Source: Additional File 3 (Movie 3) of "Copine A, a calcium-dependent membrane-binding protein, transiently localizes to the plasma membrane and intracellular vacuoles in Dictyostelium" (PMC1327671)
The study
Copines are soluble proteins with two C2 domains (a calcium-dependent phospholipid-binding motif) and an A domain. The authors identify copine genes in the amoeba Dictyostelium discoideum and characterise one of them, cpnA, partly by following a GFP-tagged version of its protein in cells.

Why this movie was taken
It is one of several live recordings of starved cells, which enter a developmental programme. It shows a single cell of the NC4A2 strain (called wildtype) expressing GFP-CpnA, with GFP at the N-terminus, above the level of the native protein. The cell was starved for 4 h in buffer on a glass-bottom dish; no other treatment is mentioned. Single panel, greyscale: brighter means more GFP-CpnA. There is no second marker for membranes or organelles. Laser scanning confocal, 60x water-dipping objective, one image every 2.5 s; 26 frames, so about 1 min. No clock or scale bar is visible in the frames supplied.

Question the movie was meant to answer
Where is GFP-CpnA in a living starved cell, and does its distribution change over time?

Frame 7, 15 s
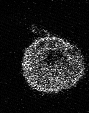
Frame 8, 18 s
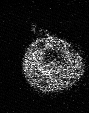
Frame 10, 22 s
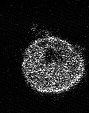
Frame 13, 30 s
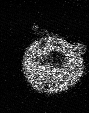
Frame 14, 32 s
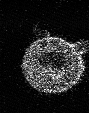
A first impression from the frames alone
Untreated cell shows a burst of very short, irregular CpnA membrane visits that speed up and then slow down. Frames show a rim at about 15, 22, 28, 32, 45 and 55 s, each clear in one image, with none in the first 12 s or the last three images. The gaps first shorten (about 7, 5, 5 s) and then lengthen (about 12, 10 s). Other work describes a slower cAMP-evoked calcium rise and longer CpnA residence, so one cAMP response per visit fits poorly. Inference: the cell may fire fast spontaneous calcium spikes or lipid pulses as a bout. The visits sit at the sampling limit, so the true rate could be higher and the apparent pattern could be aliased.

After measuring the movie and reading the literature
Repeated brief membrane visits by copine A
In one starved amoeba a calcium-binding protein clearly jumps to the outer membrane at least three times, and probably six, within 40 seconds; the source paper already reports such repeated visits, and the claimed speeding up then slowing down cannot be told from chance.

What the movie cannot show comes first. It has no calcium reporter, no membrane marker and no low-laser or EGTA condition, so the cause of the visits is untested. The claim about tempo was testable, and the tests gave it no support.

What is seen: in this one cell, copine A leaves its even cytosolic spread and lines the outer membrane, then returns. Against a ratio of 0.93 in the first six frames, the rim reaches 1.16-1.43 in frames 7, 10, 12, 14, 19 and 23. Three of the six (7, 10, 19) survive correction for testing twenty frames; the others do not. All six exceed 300 noise-only simulations of the same cell, frame 14 barely. Other edge rules reorder the weaker ones, and later frames stay modestly raised. Two of the three secure visits end by the next frame. Frames are not duplicated and saturation is small. Five of five GFP-alone cells show no rim flicker, though they sat in water. Rescaled, noise-added GFP cells gave high ratios but no isolated jumps.

Brief visits also appear in four of four other starved movies, in about nine cells, mostly judged by eye. No other cell had enough visits to test tempo.

Speeding up then slowing down arises in 12.7% of random six-event trains. A regular 5.7 s or 4.4 s beat sampled every 2.5 s fits with one wrong frame, and no rhythm is significant (p=0.42). Five gaps cannot decide.

Short calcium rises are the best explanation, by inference: copine A holds membranes with calcium and not in EGTA in broken cells. One cAMP response per visit is unlikely, since added cAMP did nothing and later evoked visits last about 15 s. Laser stress remains an even bet as the trigger. A bleb grows from frame 10, peaks at frame 15 and retracts by frame 26, overlapping the visits; but the first visit came 7.5 s before it. Only 1-4 cells in 100 respond.

The paper already holds the secure part: it cites this movie for multiple visits, gives periods of seconds to tens of seconds, proposes calcium spikes, argues against cAMP and offers laser stress with blebbing. Figure 4 shows related cells, not this one. Later papers I opened have no interval analysis in the passages read. What is left is an interval list from one cell. Faster imaging with a calcium reporter, a membrane marker and lower laser power would settle it.

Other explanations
1. Laser stress as trigger (about 50%; compatible with calcium). For: round blebbing cell, quiet start, raised late baseline, paper names it. Against: only 1-4 of 100 cells in a field respond, more with longer starvation; many scanned neighbours in S4 and S5 stay cytosolic. Laser dose was not varied: untested.
2. One cAMP response per visit (under 5%). Against: added cAMP had no effect here; evoked visits start at 7-9 s and last about 15 s; gaps here are 5-12.5 s.
3. Lipid pulses without calcium (about 8%). Untested. Against: binding mostly calcium-dependent.
4. Noise, focus or edge artefact. Under 5% for frames 7, 10 and 19; perhaps 15-25% for 12, 14 and 23, which fail correction. For: method-dependent ranking, larger radius at visits. Against: noise-only simulation never reached 1.16 in 300; real GFP cells flat.
5. Regular beat aliased by 2.5 s sampling, or random timing. Neither excluded.

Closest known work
Nearest: PMC1327671 (source, opened): same phenomenon, movie, calcium-spike idea and rejection of cAMP; lacks per-visit intervals. Left as new: only an interval list for one cell and a non-significant 4-6 s beat.
PMC6048903 (opened): CpnA moves to the membrane 7-9 s after cAMP for about 15 s, weakly; evoked and slower, in caffeine.
PMC9300675 (opened): calcium bursts in slugs, also mechanically evoked; multicellular, no copine.
PMC2890595 (opened): links CpnA and prestalk calcium oscillations to stalk fate; no such imaging in the passages read.
PMC4946917 (opening of abstract only): fast repetitive PKC translocation in beta cells; other organism.

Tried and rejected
Mask-based ratio: mask moves with the rim. 45%-level edge: noisy, ranks frame 15 above 14, frame 7 only z 3. Max-gradient edge preferred; it finds the obvious S1 visit, though it was chosen after seeing the others. S4 automatic tracking: unstable radii, not used. Sector analysis: too noisy for spread or sub-frame timing. Periodicity and V-shaped-gap tests: not significant. Rescaled noisy GFP null: noise set by hand and it inflates the ratio, so only its lack of isolated outliers is used.

